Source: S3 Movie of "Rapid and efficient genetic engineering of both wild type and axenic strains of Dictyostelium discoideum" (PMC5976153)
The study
The authors develop plasmids and transfection protocols for Dictyostelium amoebae selected while feeding on bacteria instead of in liquid medium. One part tests placing a reporter gene at a chosen chromosomal site, the act5 locus, where it replaces one of 17 genes that encode identical actin proteins.

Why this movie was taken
It is an example of cells carrying a reporter at that locus. The cells are AX2, a standard laboratory (axenic) strain, with histone H2B fused to mCherry knocked in at act5. Red is H2B-mCherry, a marker of the nucleus; grey appears to be a transmitted-light image of the same cells. There is one panel. The cells are in SorMC, a phosphate buffer with added magnesium and calcium; the caption mentions no chemoattractant or drug. A clock in the frames runs from 0 to 44 min over 90 frames, so about 30 s apart if evenly spaced. No scale is given.

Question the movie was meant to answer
Where in the cells is the H2B-mCherry signal, how does it compare between cells, and what happens to it and to the cells over the recording?

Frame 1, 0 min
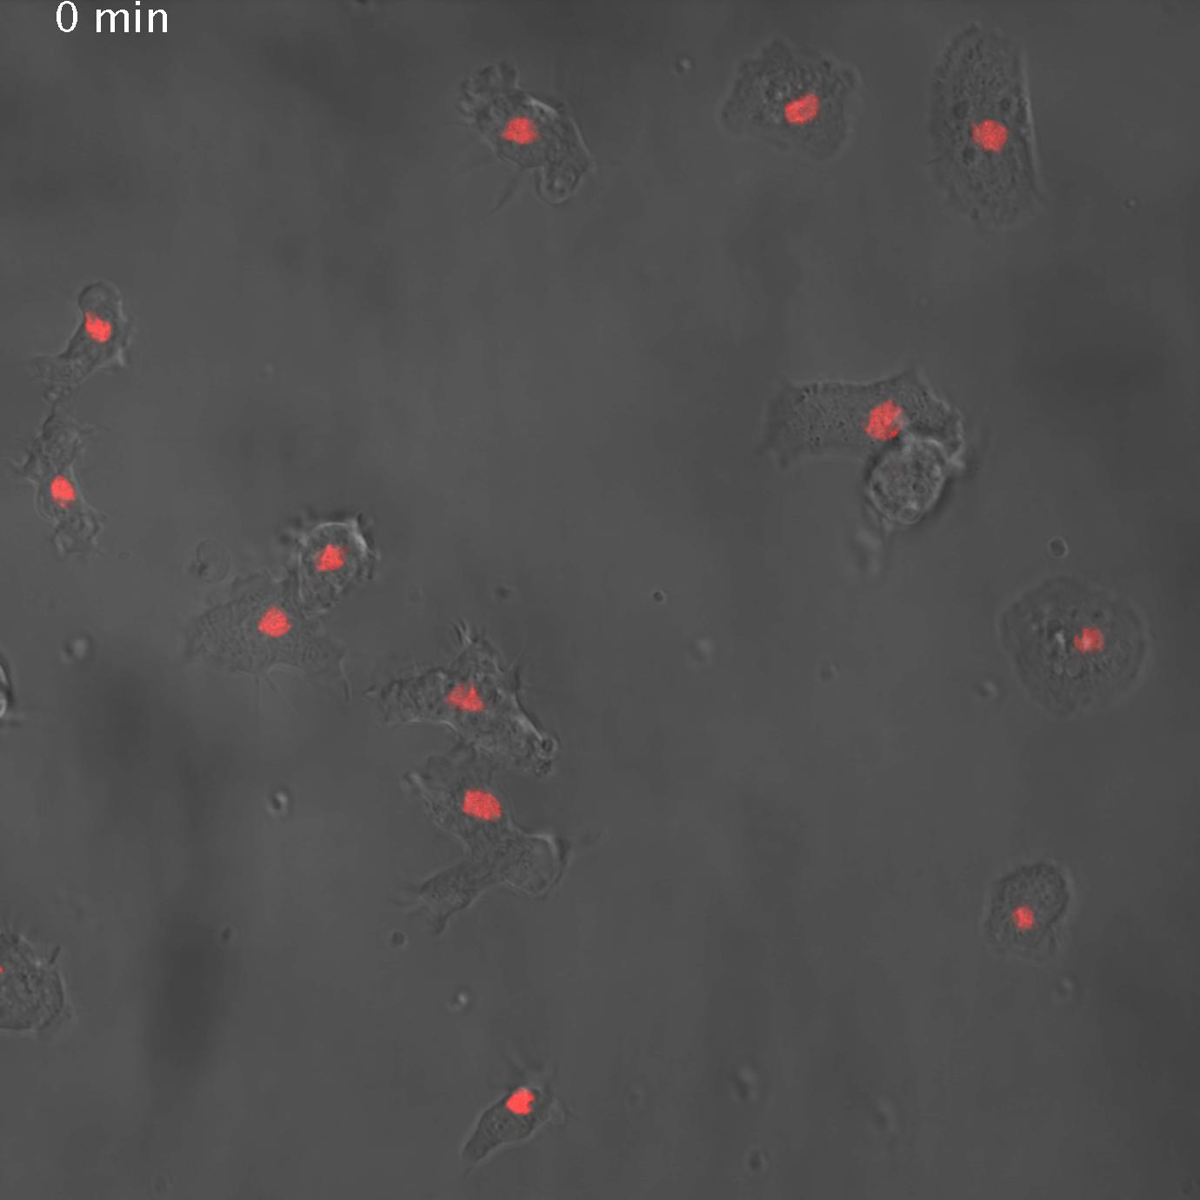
These Dictyostelium amoebae carry histone H2B-mCherry, which assembles into nucleosomes and so reports chromatin and the nucleus. Inserted as one chromosomal copy at act5, the reporter should be driven by that locus's strong actin promoter and be expressed far more evenly than from plasmids that vary in copy number. Because the other actin genes encode the same protein, losing act5 should be tolerated, and crawling, which depends on actin polymerisation at the leading edge and myosin II contraction at the rear, offers a rough check. The movie asks whether every cell keeps a nuclear signal while behaving normally; any division would also show as chromosome condensation and separation.

At the start, nearly every cell has one compact H2B-mCherry patch and little visible signal in its cytoplasm, as expected for interphase, with no separating chromosome sets. Brightness is broadly similar, though weaker in the broad, flat cell at the right; focus or nuclear position could explain that. Notches and dim gaps in some nuclei are probably nucleoli, which in Dictyostelium lie against the nuclear envelope. The rounded cell touching a spread neighbour shows no clear signal of its own, perhaps because its nucleus is out of focus. Lobes, ruffles and thin filopodia suggest an active actin cortex, but one frame cannot show movement. The buffer lacks nutrients, so starvation has probably begun, yet the cells remain scattered, without aggregation streams.

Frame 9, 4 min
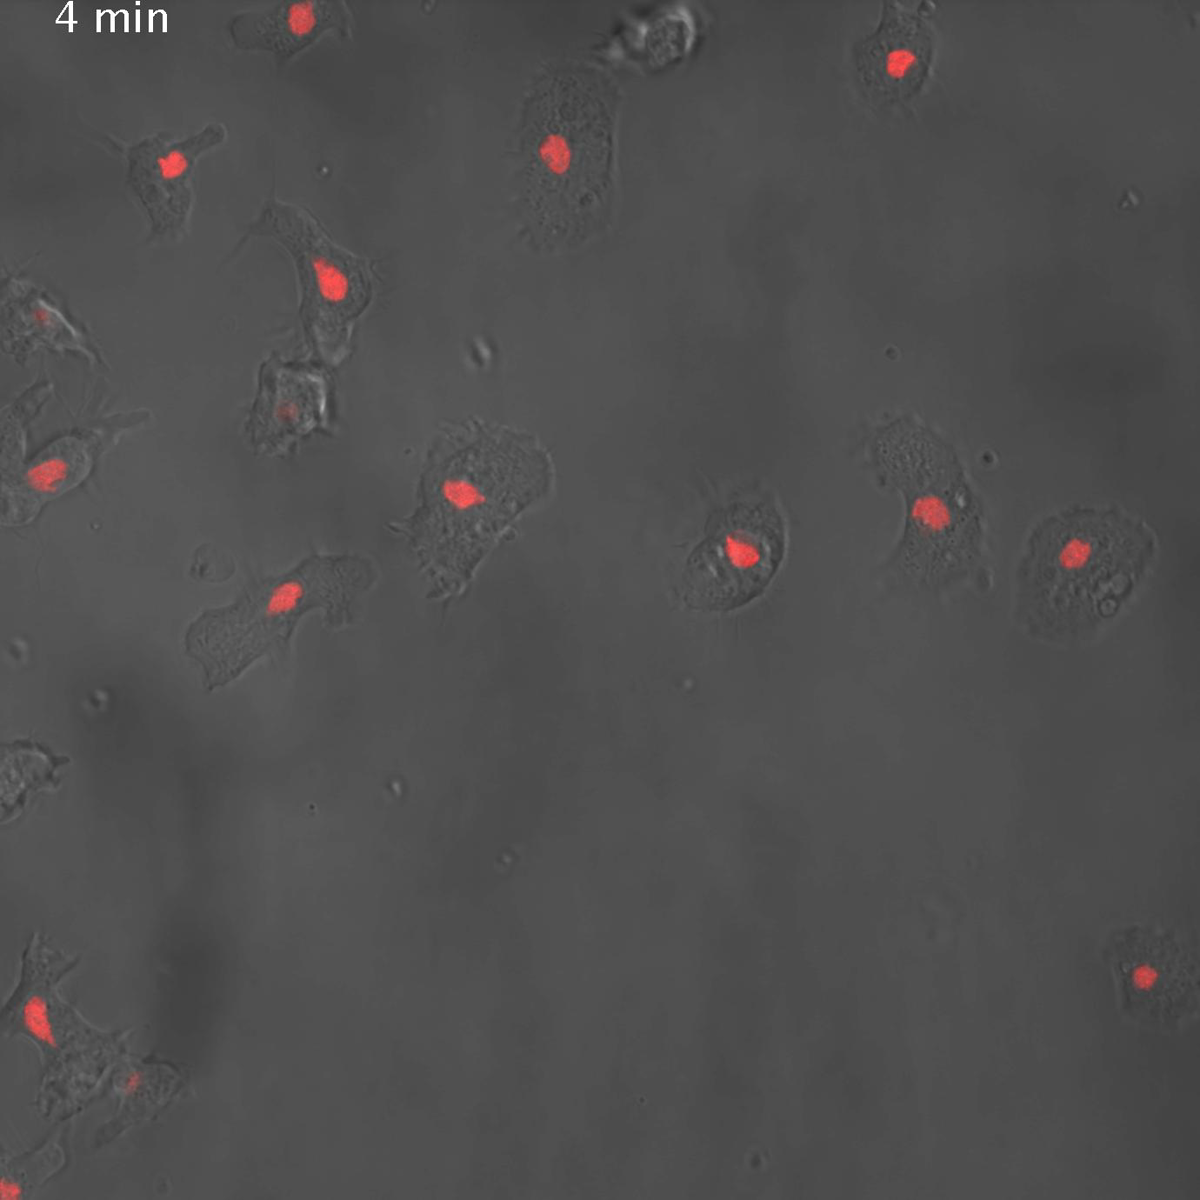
The cells are crawling actively but each in its own direction, so losing act5 has not stopped the actin cortex from driving movement. The broad cell near the upper right travels steadily across the field, roughly four of its own widths, with its long axis across its path. This resembles the persistent fan-shaped crawling described in other Dictyostelium cells, probably with one wide actin-rich front. A cell to its lower left merely reshapes and barely moves.

The rounded cell that lacked a signal flattens, reveals a bright nucleus and leaves its neighbour, which supports the focus explanation. Another cell contracts and its nucleus dims within about a minute, too fast for histone loss and probably because the nucleus left the focal plane. H2B-mCherry stays nuclear, and some nuclei look stretched, probably squeezed as the cells change shape. No chromosome separation is visible, and cells touch and part without forming streams.

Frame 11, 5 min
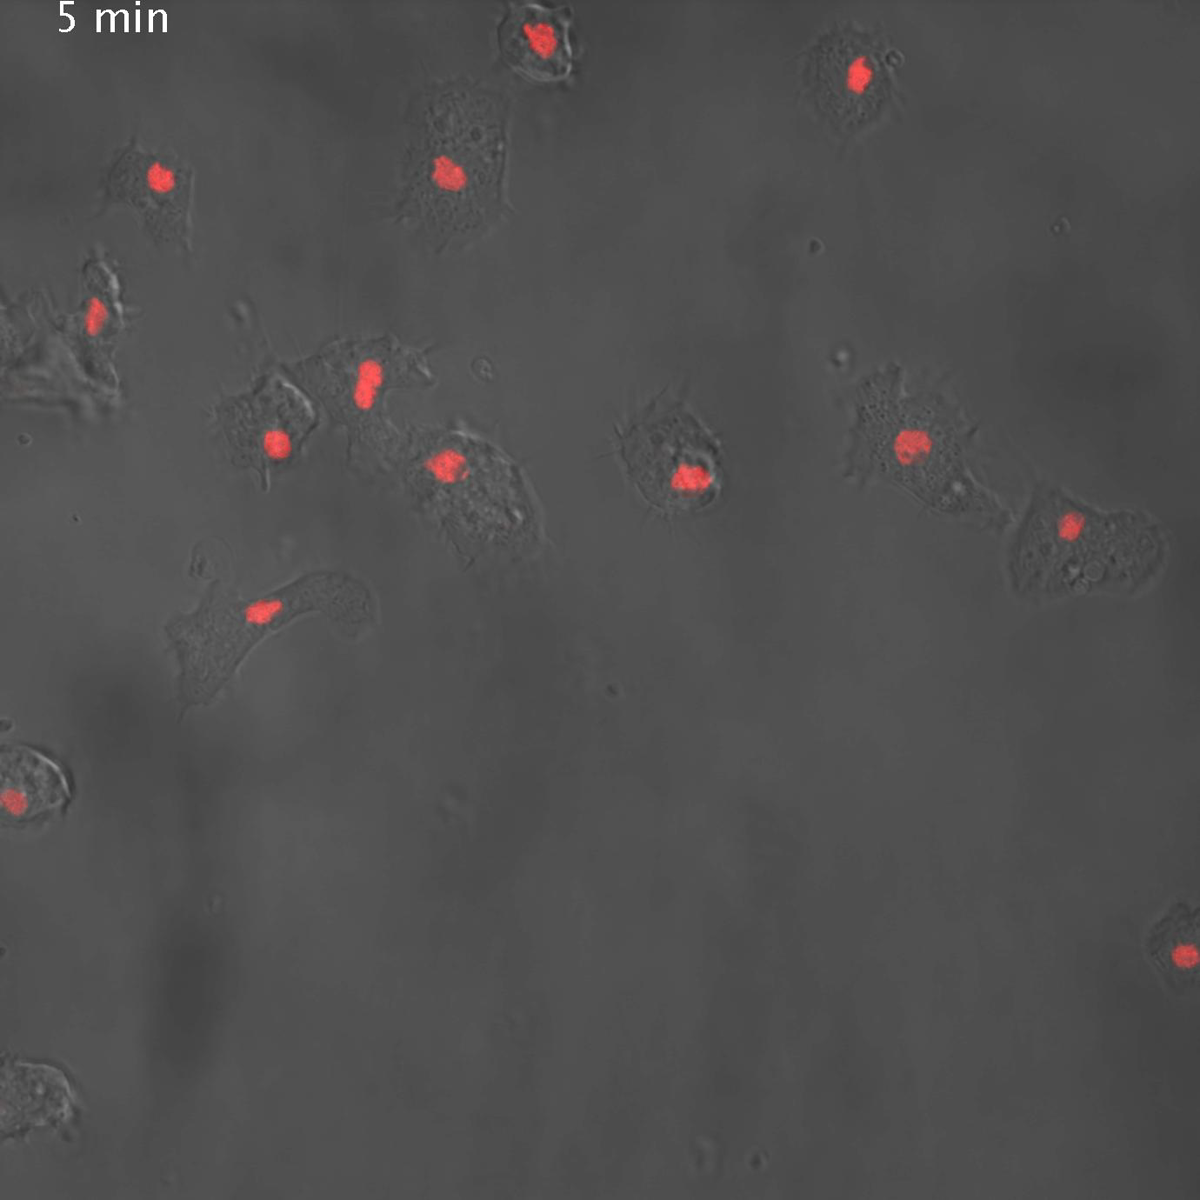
The cells keep remodelling their actin cortex, and H2B-mCherry signal returns in cells where it had been faint or absent. The rounded cell beside the fan-shaped one shows no nucleus at first, then a bright one. The dim contracted cell below its elongated neighbour also recovers, while the central cell rounds up, its nucleus fades, and both reverse as it respreads. About a minute is too short for much new histone to be made and imported, so this strengthens the focus explanation.

The fan-shaped cell advances about one width, still broadside and carrying its nucleus along, whereas the two-lobed cell at lower left stretches between opposing ends, probably competing fronts, with little net travel. Its nucleus lengthens in the narrow waist, then shortens, supporting passive squeezing.

One spreading cell's nucleus becomes a constricted, two-lobed body, having been compact shortly before. Deformation is likely, but early chromosome separation cannot be excluded until the lobes part or merge.

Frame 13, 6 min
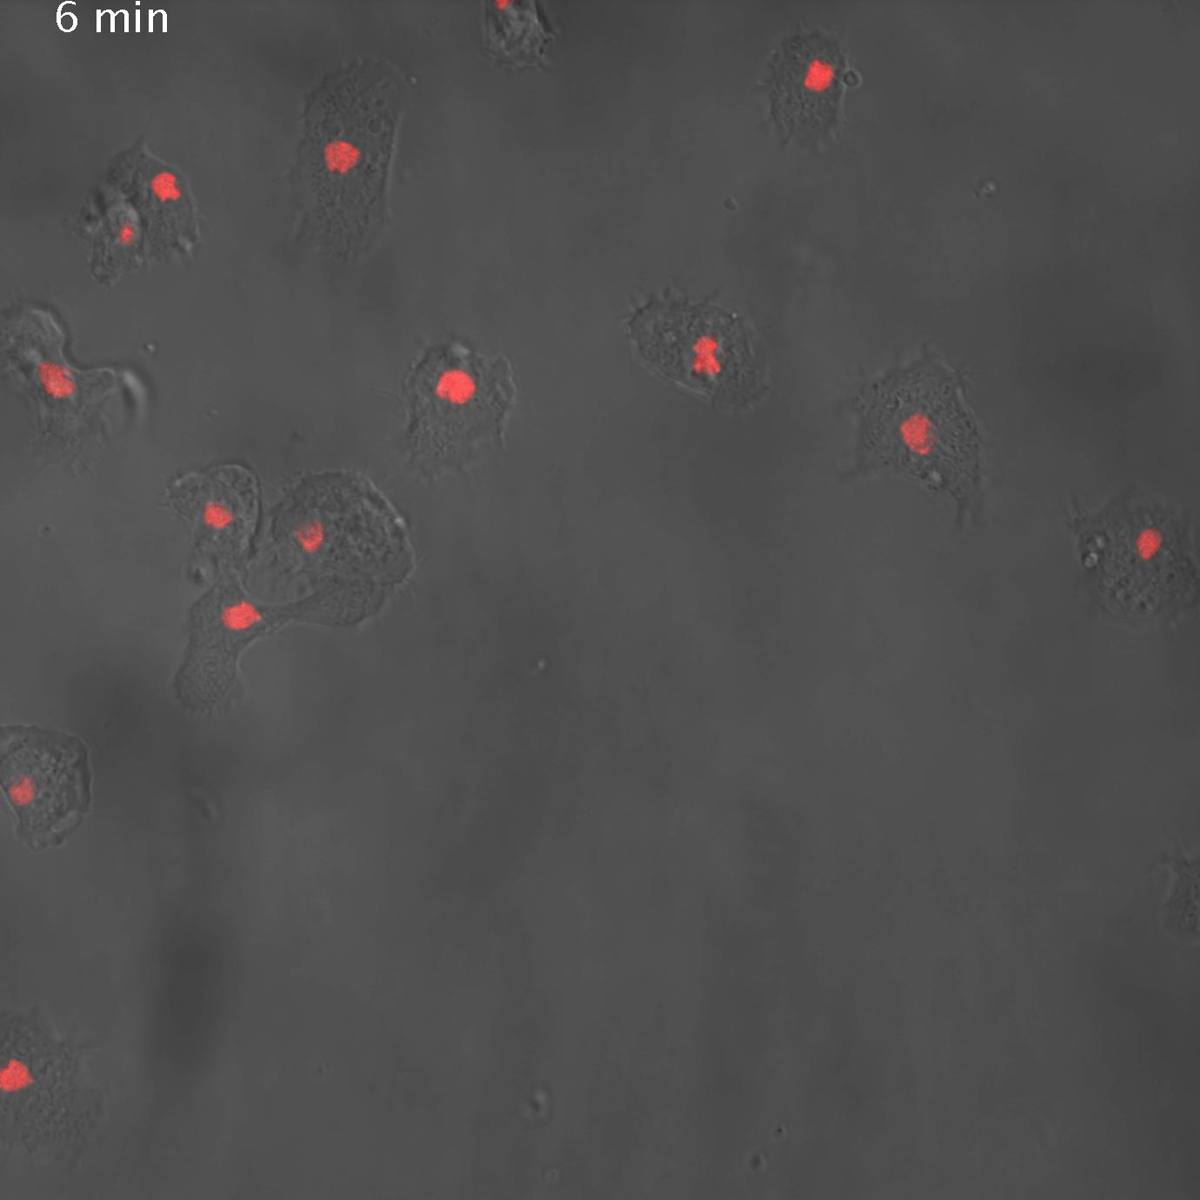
The constricted two-lobed nucleus was a squeezed interphase nucleus and not an early division: it stays lobed as its cell pulls away from its neighbours, then becomes one compact, rounded body when the cell spreads alone. The central cell now carries a pinched, X-shaped nucleus as it crawls toward the upper edge, so soft nuclei probably deform under cytoskeletal forces, although its lobes must also merge to exclude mitosis.

The fan-shaped cell moves about one more width, broadside and lengthening across its path, as expected for a persistent actin-rich front. The two-lobed cell keeps both arms and its nucleus shortens; two neighbours crawl into contact with it, forming a loose cluster without the head-to-tail order of a stream.

H2B-mCherry dims and recovers in one of those neighbours, and a nucleus appears in the previously unlabelled lower-left cell as it flattens, so nuclear position and focus still explain most brightness changes.

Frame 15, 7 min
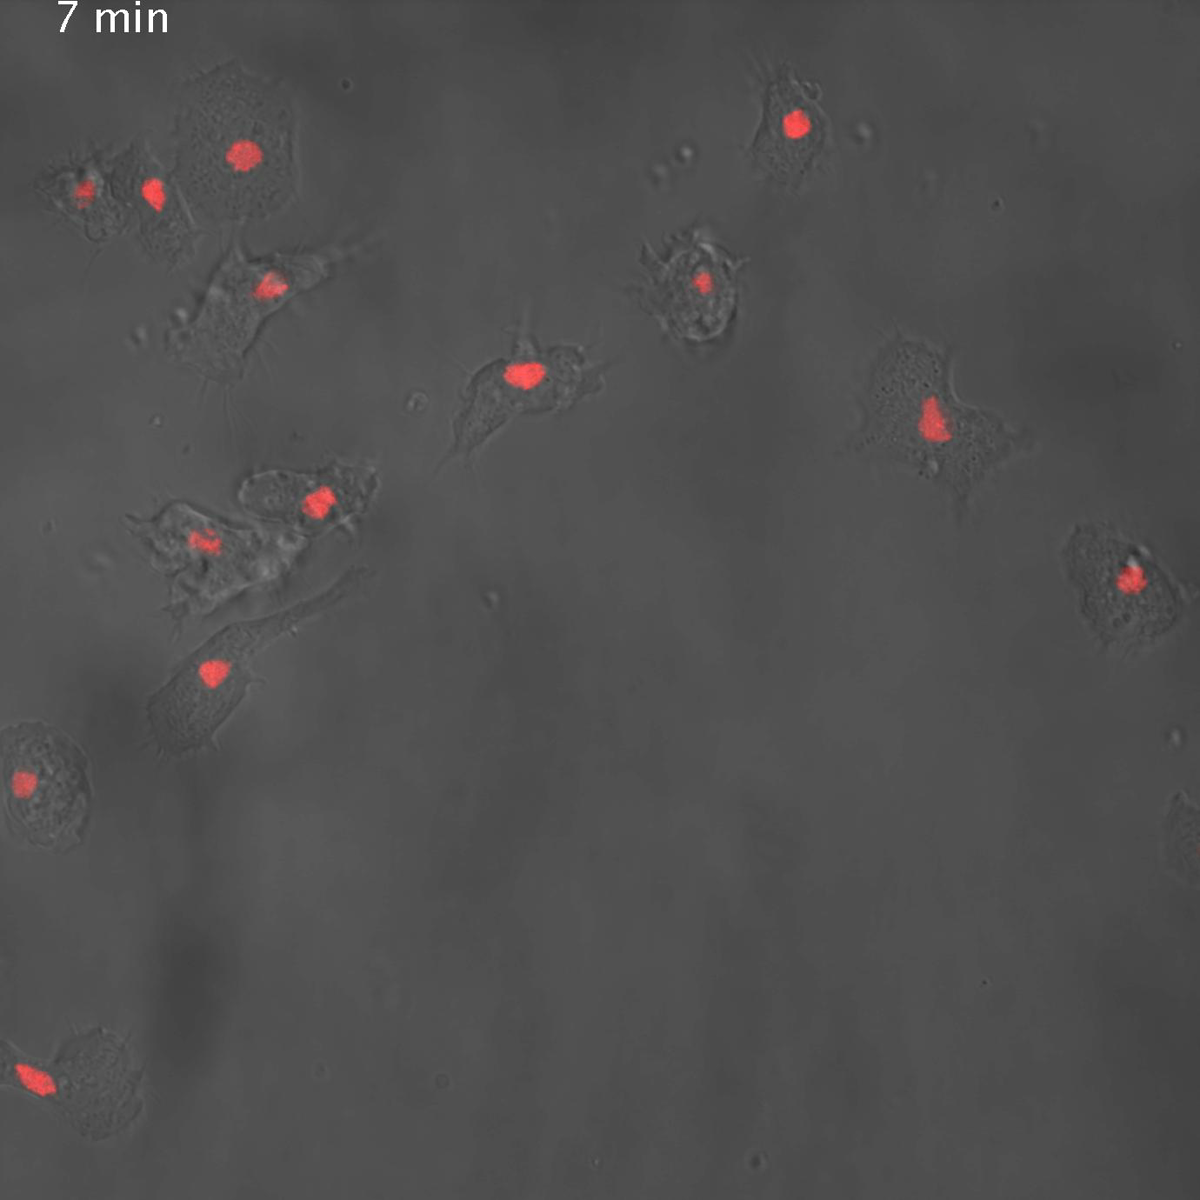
The two-lobed cell ends its standoff: the lower-left lobe broadens and advances with the nucleus, while the opposite arm thins into a tail. One actin-rich front has probably suppressed or outpulled its rival, letting myosin II retract the losing side. A neighbour near the center similarly changes from rounded to elongated and crawls rightward, trailing a thin tail. The cell from the left edge covers about two cell widths, much faster than its neighbours.

The fan-shaped cell advances about another width but becomes shorter across its path and reaches another cell. Contacts still give no head-to-tail stream.

The X-shaped nucleus becomes one small body as its cell contracts. This argues against division, although its dimming means part may be out of focus. In the lower-left cell, H2B-mCherry stretches into a spindle-shaped patch exactly where the cell narrows behind its advancing lobe, supporting passive squeezing of the nucleus. No chromosome sets separate.

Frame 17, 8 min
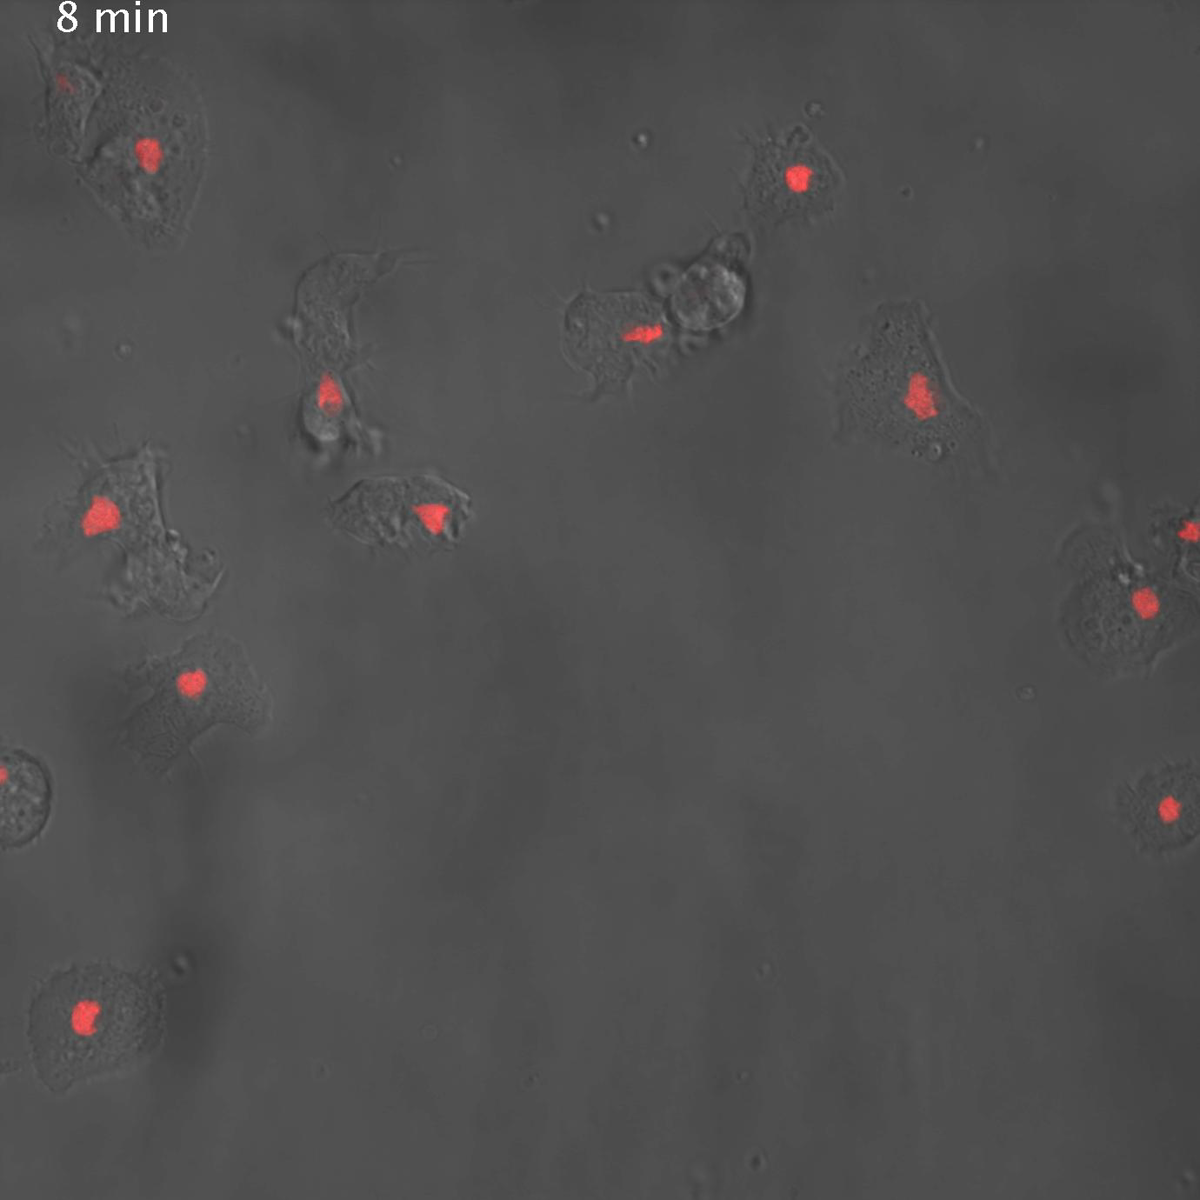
Lower-left, the squeezed cell shows how reversible nuclear deformation is: as its tail retracts and its body spreads, its spindle-shaped H2B-mCherry patch becomes one compact, notched nucleus, supporting passive squeezing. The formerly two-lobed cell pulls in its long tail and broadens while its nucleus barely moves, as expected if myosin II retracts the losing arm.

The central cell crawls rightward until it meets the rounded cell, its nucleus stretching into a narrow bar beside the contact, probably under local compression. The rounded cell bulges upward with bleb-like protrusions and its dim nucleus disappears. Focus is likeliest, but Dictyostelium also rounds up in mitosis, so my argument against division there needs its nucleus to reappear single.

In the upper-left cluster, the broad, probably fan-shaped cell pushes on leftward, overlapping its neighbours; only two of three nuclei remain clear, so one is probably out of focus or hidden. Elsewhere one cluster member crawls away: contacts remain transient, without streams or visible chromosome separation.

